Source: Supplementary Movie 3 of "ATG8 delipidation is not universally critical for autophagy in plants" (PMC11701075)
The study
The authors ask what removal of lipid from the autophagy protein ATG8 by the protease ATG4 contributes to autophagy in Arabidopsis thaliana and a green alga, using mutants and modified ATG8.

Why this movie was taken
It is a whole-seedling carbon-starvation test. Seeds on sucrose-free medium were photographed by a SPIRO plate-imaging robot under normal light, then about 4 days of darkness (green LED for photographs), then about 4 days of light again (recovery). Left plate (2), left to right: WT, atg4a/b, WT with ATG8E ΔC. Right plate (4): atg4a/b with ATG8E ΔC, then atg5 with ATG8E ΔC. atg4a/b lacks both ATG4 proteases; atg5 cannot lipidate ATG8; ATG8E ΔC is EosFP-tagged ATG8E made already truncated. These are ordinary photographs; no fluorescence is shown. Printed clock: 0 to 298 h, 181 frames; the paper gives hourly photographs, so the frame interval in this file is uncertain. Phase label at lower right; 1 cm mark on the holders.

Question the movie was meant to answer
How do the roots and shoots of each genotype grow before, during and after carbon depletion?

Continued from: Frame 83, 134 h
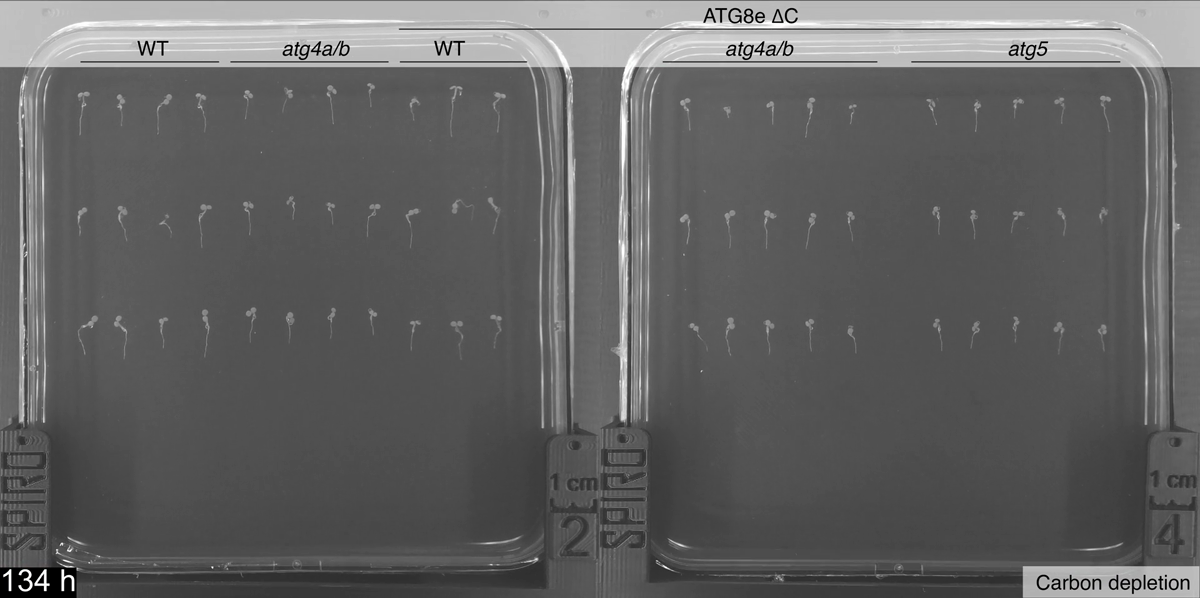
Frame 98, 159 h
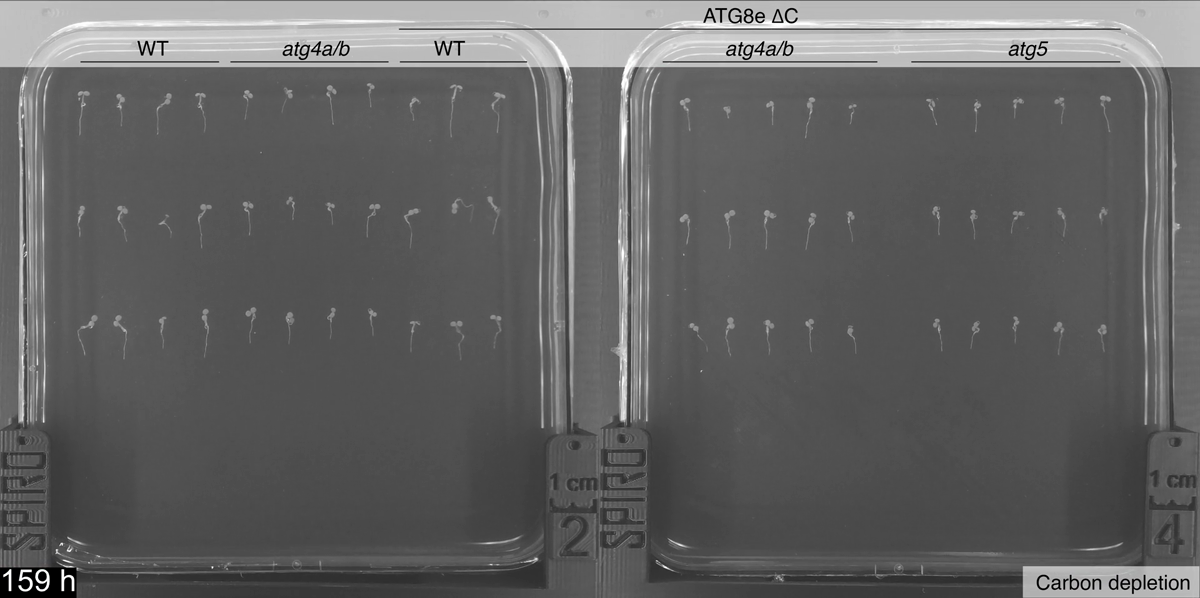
The seedlings are still in growth arrest, now more than 60 h into darkness. From 134 to 159 h the traceable primary roots gain no measurable length in any of the five genotypes, and cotyledons neither expand nor collapse. The WT shoots that bent and rose up to 134 h shift only slightly further, so even that small dark response is fading, probably as carbon runs short.

What else differs between genotypes is probably internal. In other studies, prolonged darkness makes plant cells respire amino acids and lipids, and autophagy mutants lose chlorophyll and die sooner because that recycling is impaired. Yet atg5 with ATG8E ΔC and atg4a/b stand as intact as WT here. Turgid-looking tissue shows no gross collapse, but walls can hold a seedling's shape after cells have weakened, and green light hides yellowing. Equal root arrest therefore cannot show whether delipidation matters; regrowth from root and shoot meristems on return to light will be the more telling test.

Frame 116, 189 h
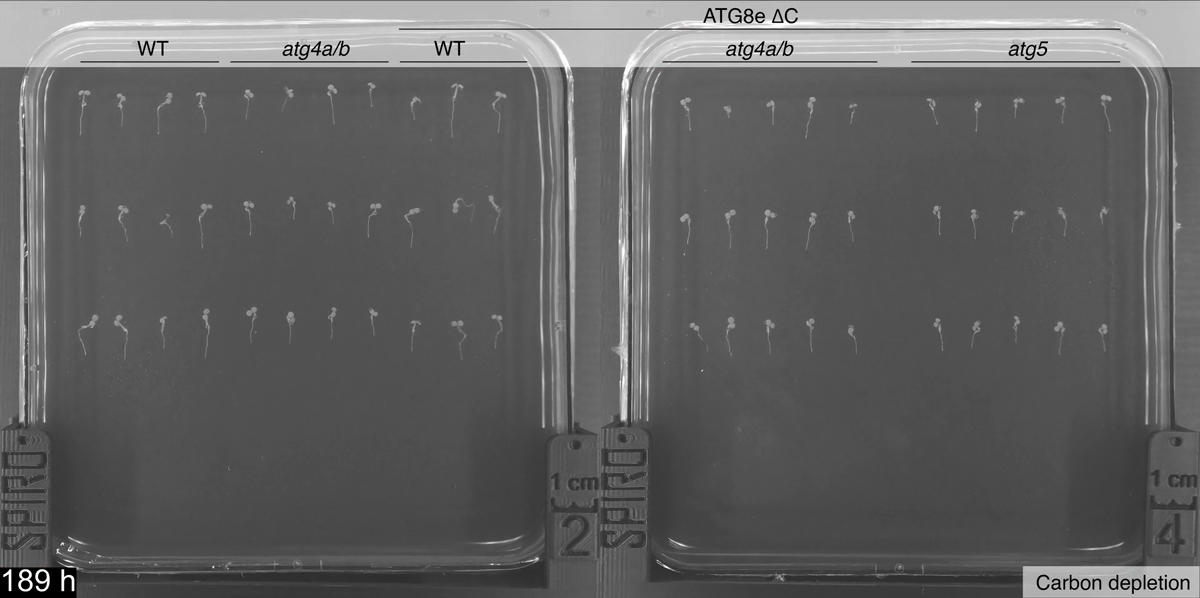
The seedlings reach about 93 h of darkness with almost no further change. From 159 to 189 h the traceable roots keep their length in all five genotypes, and cotyledons neither expand nor visibly collapse; a few WT shoots still turn slightly. Four days without photosynthesis have stopped root growth equally. The one visible difference of the dark period is in the shoots: most WT seedlings and about half of those with ATG8E ΔC have moved since 96 h, one by about 2 mm, while nearly all atg4a/b and atg5 shoots stayed put, with or without the construct.

Underneath, the cells are probably paying for maintenance with their own proteins and membrane lipids. WT can recycle these through autophagy. atg5 should lack that route even with ATG8E ΔC, so its cells may be losing the ability to restart. atg4a/b may be less completely blocked: Arabidopsis ATG8H and ATG8I naturally end in the exposed glycine and might be lipidated without ATG4. ATG8H alone restores carbon-starvation tolerance to a mutant lacking all nine ATG8s (PMC12450472), though whether it matters here is unknown.

With darkness nearly over, these root lengths are the baseline for recovery, which will depend on living meristems and working chloroplasts.

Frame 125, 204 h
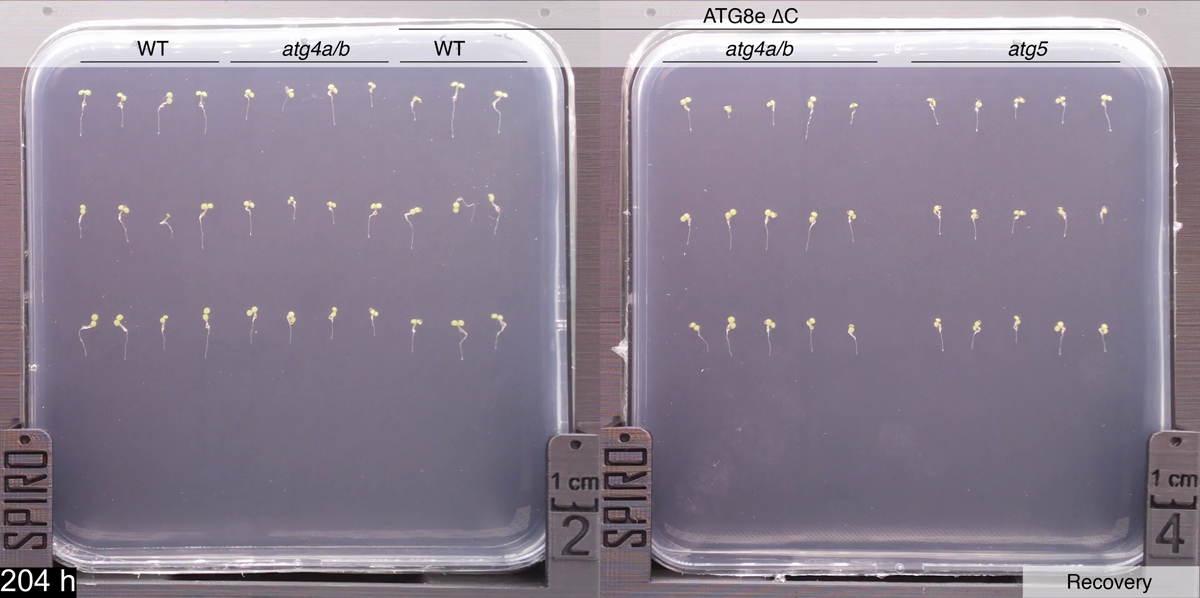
The seedlings are back in light after about 95 h of darkness, but none has visibly restarted root growth. White light, on by 191 h, shows that cotyledons of nearly all seedlings in the five genotypes are still open and pale yellow-green. The exception is one small atg5 seedling in the middle row: green before darkness, it returns cream-coloured with a brown patch, and its cotyledons shrink further by 204 h. Its cells probably lost chlorophyll and began to die in the dark, out of sight under green light.

Elsewhere, through 204 h, cotyledons broaden by a tenth at most and traceable roots gain no measurable length. Even WT needs more than about 13 h to recover visibly. Its cells probably must first repair photosynthetic machinery and make enough sugar to cover respiration before exporting any to the root. In other studies, that sugar reactivates TOR and division in the root meristem. Light is also a hazard, because weakened chloroplasts that absorb more energy than they can use form reactive oxygen.

Since WT is also paused, the lag in atg4a/b, with or without ATG8E ΔC, and in atg5 cannot yet be called failure.

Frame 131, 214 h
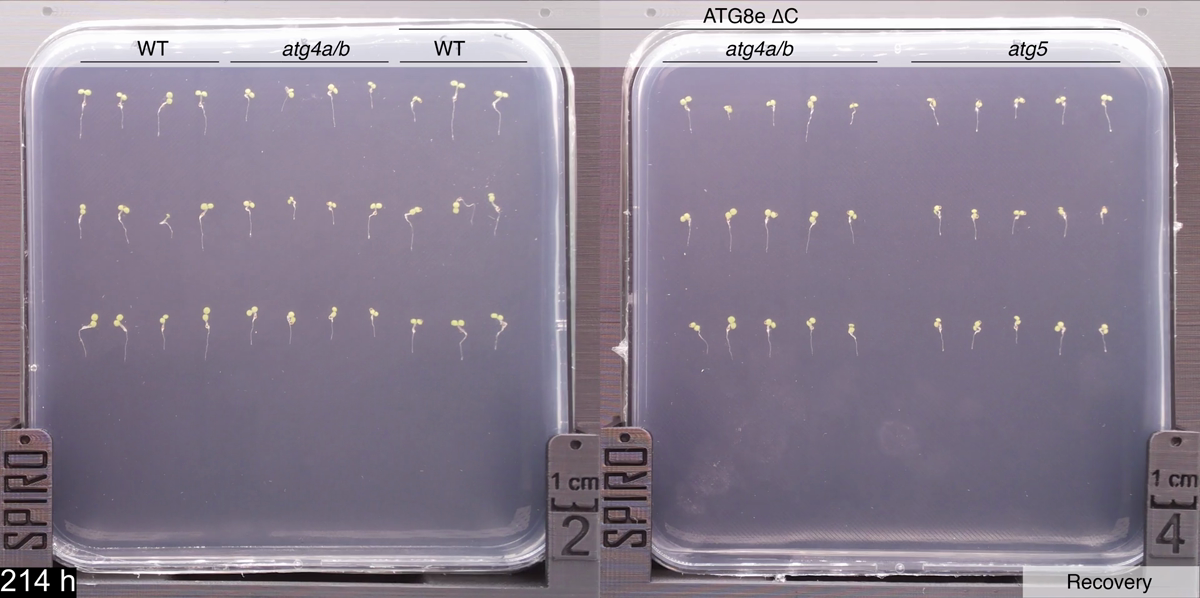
The seedlings have come through the first night of recovery, and their cotyledons respond before their roots. They were dark by 206 h, still dark at 211 h and lit again by 213 h. By then cotyledons of both WT groups and of atg4a/b with ATG8E ΔC are about a sixth broader than when light returned, those of atg4a/b about a tenth and those of atg5 hardly at all. Cotyledon expansion is mainly cell enlargement, so it can restart while carbon is still too scarce for the root meristem; any starch made in that first day was probably small and largely consumed overnight.

Roots advance only about 0.2 to 0.4 mm since 204 h, near the limit of measurement, and clearest in some atg4a/b seedlings with ATG8E ΔC, in which a few gain up to about 0.7 mm. atg5 roots show no gain. These differences are still too small to rank the lines firmly.

The middle-row atg5 shoot that returned pale and browned remains shrunken, probably dead or dying tissue, but one small plant is weak evidence about the genotype.

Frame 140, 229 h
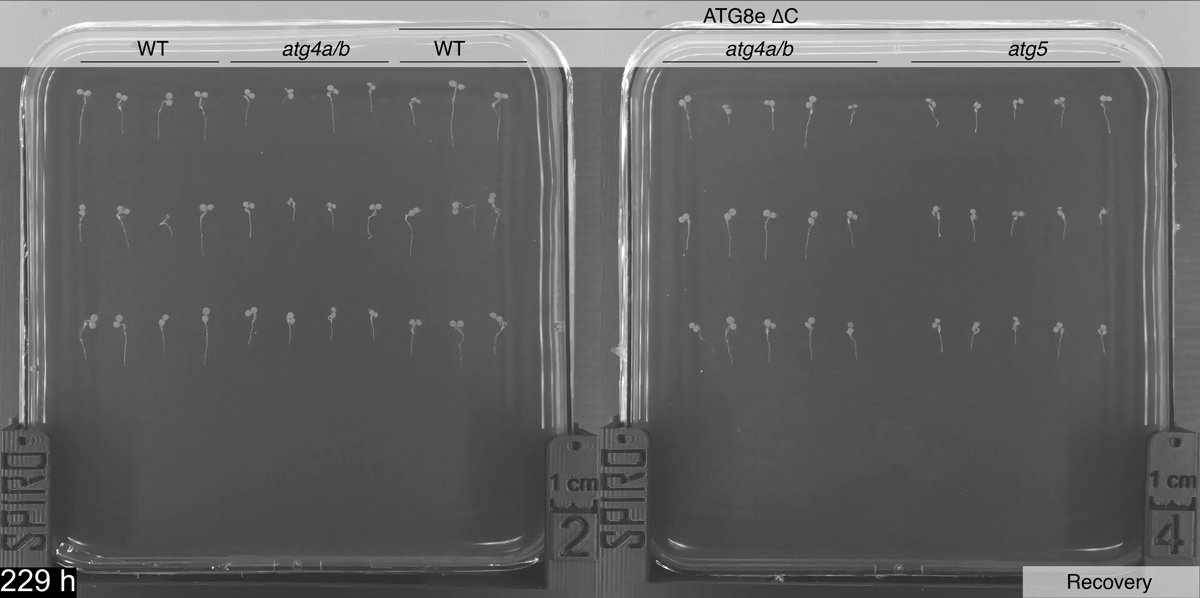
The lines have begun to separate. After a second full day of recovery light, ending in darkness by 229 h, roots of both WT groups and of atg4a/b with ATG8E ΔC have grown by about 0.7 to 0.9 mm since 214 h, the longest by 1.3 mm, and most of that was already visible in daylight. Their cotyledons are now roughly 40% larger than when light returned, so they are probably earning enough carbon to expand and to export sugar that restarts the root meristem.

The atg4a/b roots without the construct are mixed: three in the top row gain 0.7 to 0.9 mm, while most do not advance. Their cotyledons have broadened by less than a fifth. Pre-trimmed ATG8E thus already brings atg4a/b level with WT, as expected if it restores autophagy without delipidation.

Most atg5 roots gain little or nothing and their cotyledons expand by only about 15%. In one atg5 and one atg4a/b seedling the root end has started to bend aside instead of growing down, so their tips are active but not advancing. The pale middle-row atg5 shoot is unchanged, with no sign of death spreading to its neighbour.

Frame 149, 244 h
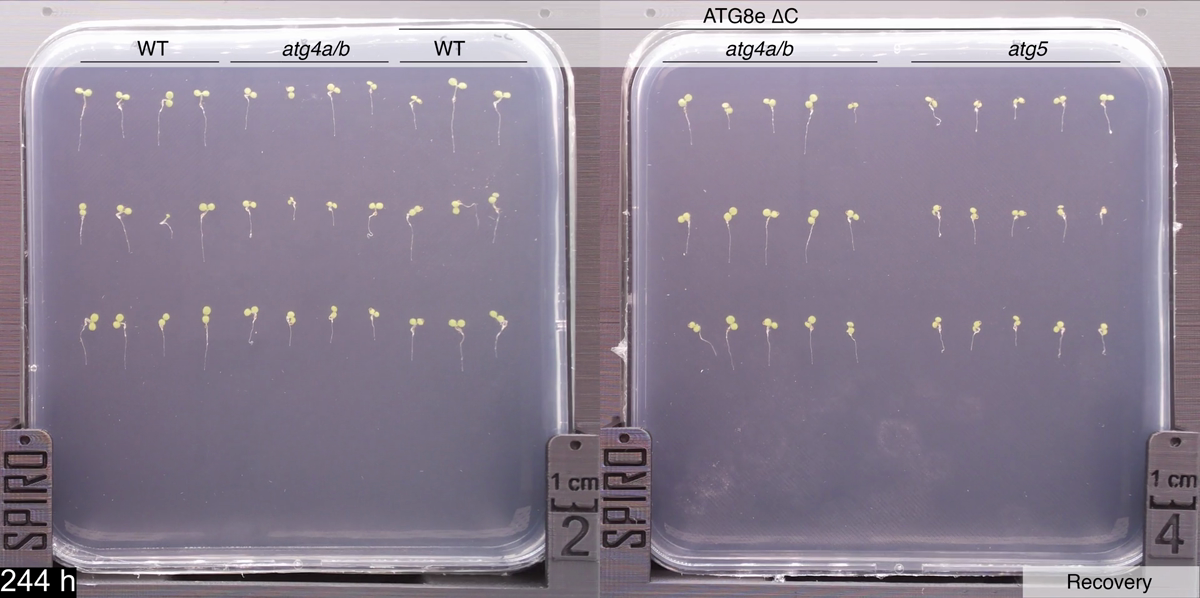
The recovering seedlings are now turning restored photosynthesis into steady growth. After the night, lit again by 238 h, roots of both WT groups and of atg4a/b with ATG8E ΔC have each gained a little over a millimetre since 229 h, some of it in the dark and some in daylight. Meristems have clearly restarted in all three, probably on sugar exported from cotyledons that are now about 1.7 times their size at the return of light.

atg4a/b with the construct keeps pace with WT, which fits a return of autophagy without delipidation. Without it, about half of the atg4a/b roots gain 0.7 to 1.1 mm and the rest hardly any. In atg5, four roots gain 0.7 to 0.9 mm and most barely advance; cotyledons of both lines have expanded by about 1.4 times. Several atg4a/b and atg5 root ends are curling sideways, which hides part of their growth and suggests weak penetration of the agar or disturbed tip growth.

Most atg5 cotyledons retain yellow-green tissue; only the small middle-row shoot stays shrunken. The sideways root in WT with ATG8E ΔC still ends in a downward-turned tip, so its gravitropism is intact.

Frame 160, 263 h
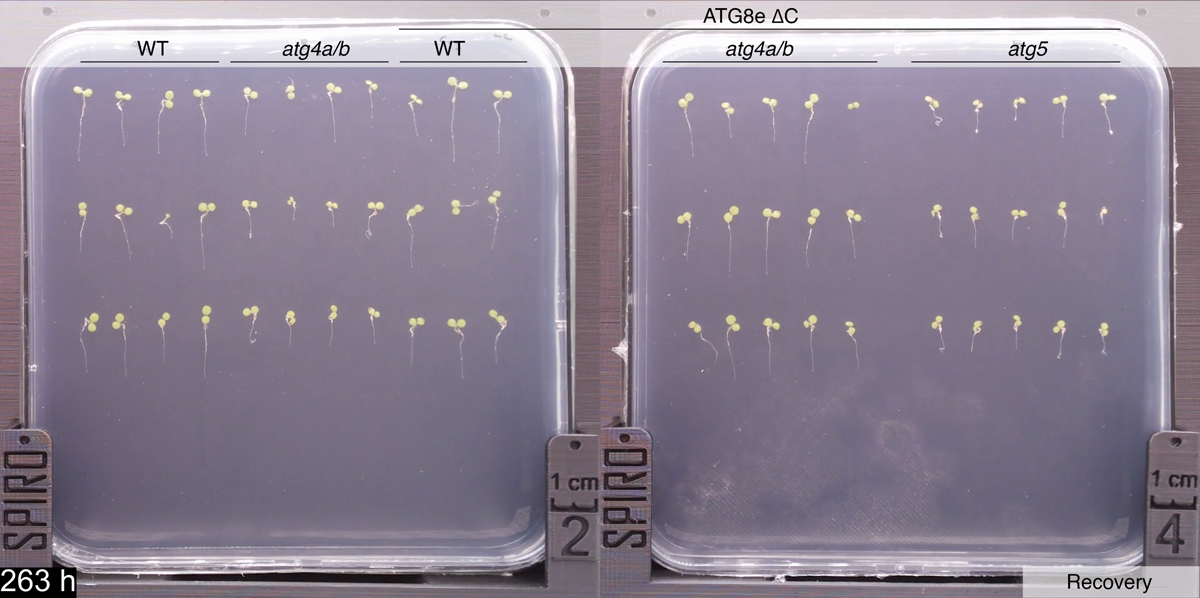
The seedlings of both WT groups and of atg4a/b carrying ATG8E ΔC keep up root regrowth. Across late day, a night (dark from 253 to 259 h) and dawn, most traceable primary roots in these three groups lengthen by roughly 1 to 2 mm, continuing at similar pace in the dark. The cotyledons, now about twice as large as when light returned, probably store enough starch to supply sugar after dusk.

Roots of atg4a/b without the construct and of atg5 with ATG8E ΔC typically gain 0.4 mm or less, but the best of each reach about 1.3 mm. This strengthens the case for rescue: pre-trimmed ATG8 probably restores enough autophagy without ATG4-dependent delipidation. It also shows that a minority of atg5 meristems survived without the lipidation pathway. Several roots in these two lines coil at the end, so straight-line gain understates their growth. Most atg5 cotyledons are yellow-green and slowly enlarging.

Three roots no longer lie on the agar. The sideways root of WT with ATG8E ΔC swung off the surface between 244 and 251 h, and one root each in atg4a/b and in atg4a/b with ATG8E ΔC also lifted, so their lengths cannot be compared.

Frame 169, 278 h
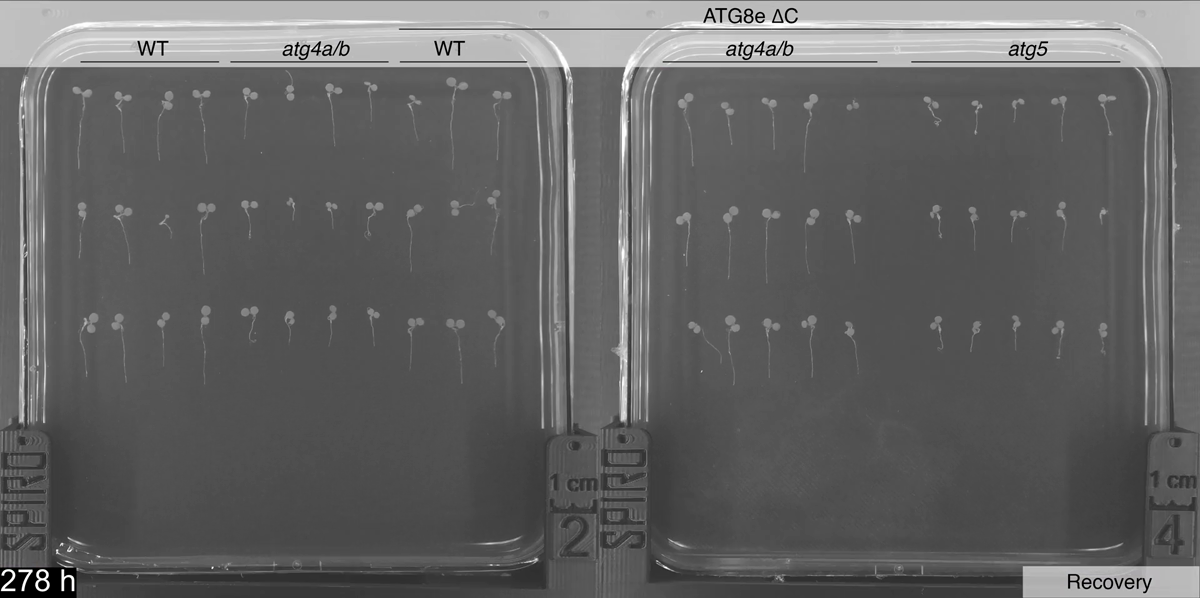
The seedlings keep the pattern seen at 263 h, as both WT groups and atg4a/b with ATG8E ΔC continue root regrowth. Through a day of light and into the next night (dark by 278 h), their downward roots gain roughly 1 to 1.5 mm, up to 2 mm in atg4a/b with ATG8E ΔC. Those of atg4a/b alone and of atg5 with ATG8E ΔC mostly show none, with a few in each adding 0.4 to 0.7 mm. Persistence over another day makes a passing delay a weaker explanation for the lag.

The growing roots are probably supplied with sugar from the cotyledons, which are still enlarging, to well over twice their starting area in the strong lines; no clear true leaves are visible. The matched atg4a/b lines favour functional autophagy without ATG4-dependent delipidation, and atg5 suggests the pre-trimmed protein still needs lipidation to work well. The slight growth of atg4a/b would fit some residual autophagy, perhaps through ATG8H or ATG8I, but this is a guess, and some atg5 roots grow as much.

The sideways WT root now points up the plate and stays there after dusk, so it is free of the agar and tells nothing about gravity sensing.

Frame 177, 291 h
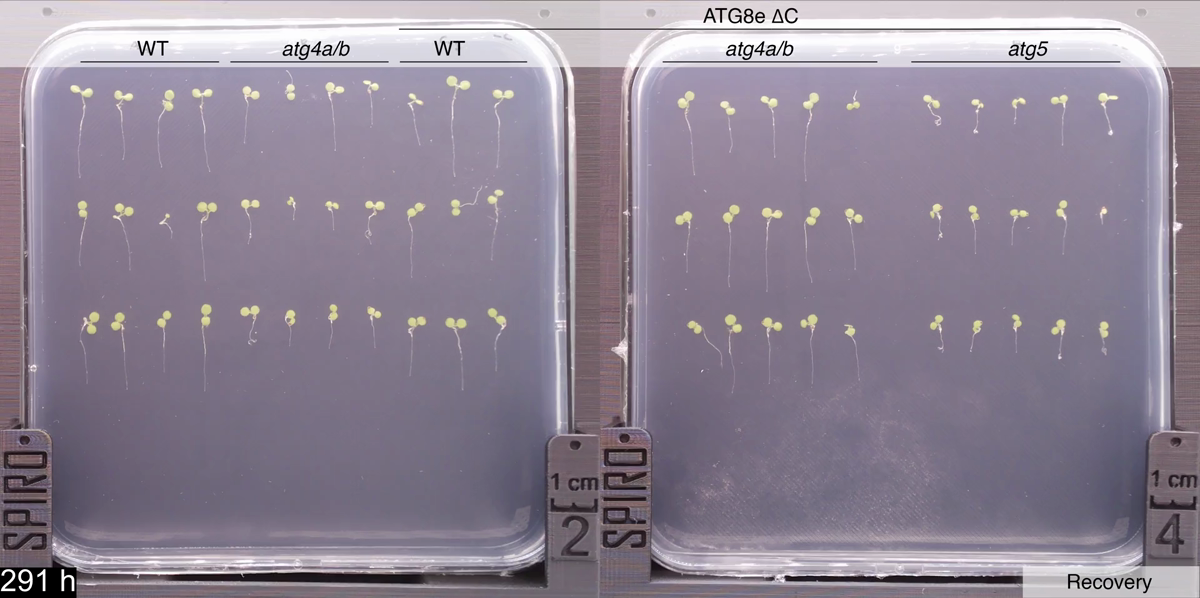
The seedlings carry the same split through a fourth recovery night since regrowth became possible (dark until at least 284 h, lit by 286 h) and into morning. Most downward roots in both WT groups and atg4a/b with ATG8E ΔC gain roughly 1.3 to 2 mm, some of it before dawn, so sugar supply, probably from starch, still lasts the night. atg4a/b alone gains about 0.7 mm, at most 1.3; most atg5 roots with ATG8E ΔC gain 0.2 mm, though about six add 0.7 to 1.1 mm.

Several short atg5 roots end in a pale knot. In the clearer cases it is the root itself, curled back and looped near its tip, so these meristems still made tissue without advancing; in others crowded root hairs or a film of water could add to it. Two curled atg4a/b roots have now sent a thin straight end down past their coil, so the curling can be outgrown.

Most atg5 cotyledons are yellow-green, so chlorophyll alone does not restore normal root growth. The small middle-row atg5 shoot remains cream with a brown patch, as it has been since light returned. The matched lines continue to favour rescue without delipidation.

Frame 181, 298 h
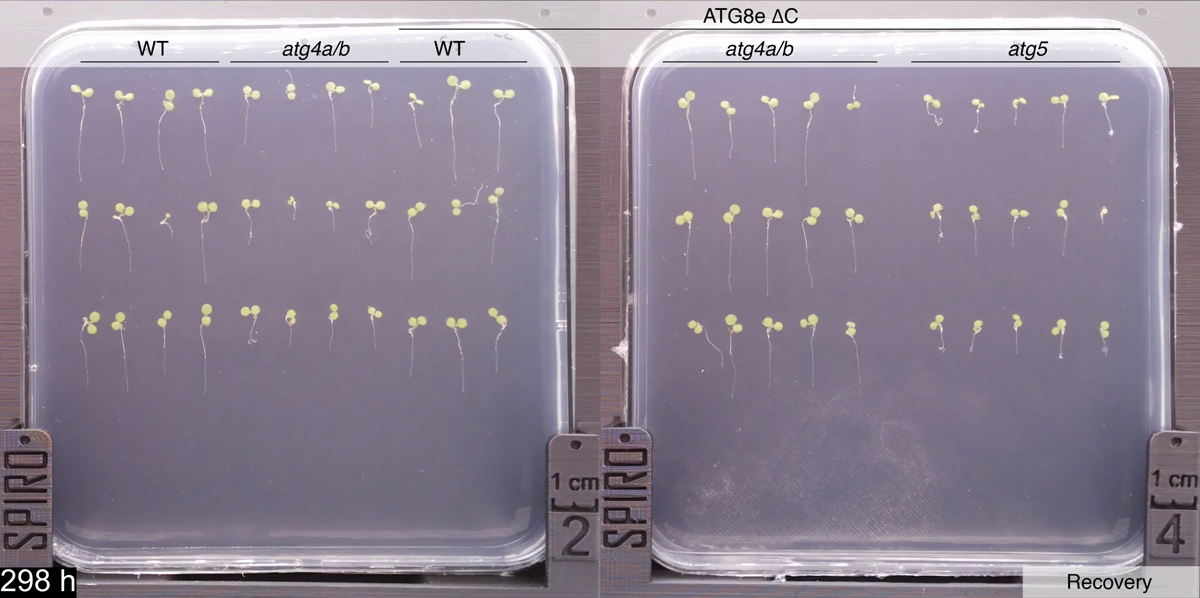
The seedlings end the recovery still divided. Over these last 7 h of light, the clearer roots of both WT groups and of atg4a/b with ATG8E ΔC advance by about 0.2 to 0.7 mm; atg4a/b alone and atg5 with ATG8E ΔC mostly show no measurable gain. The interval adds little, so the case rests on the preceding days.

Since light returned, nearly all WT roots have grown 5 to 10 mm and those of atg4a/b with ATG8E ΔC 6 to 10 mm, against 0 to 6 mm in atg4a/b and 0 to 5 mm in atg5, most of them under 3 mm. Roots elongated before darkness and stopped in all five genotypes during it, so for roots autophagy seems to matter mainly for restarting. Pre-trimmed ATG8E probably lets atg4a/b cells recycle enough during starvation to keep root meristems competent, even without ATG4-dependent delipidation.

The two atg4a/b lines are on different plates, but each plate also carries both growing and stalled lines, which argues against a plate effect. Without atg5 lacking the construct, failure to rescue atg5 is inferred, some of its roots did regrow, and autophagy itself was never seen.

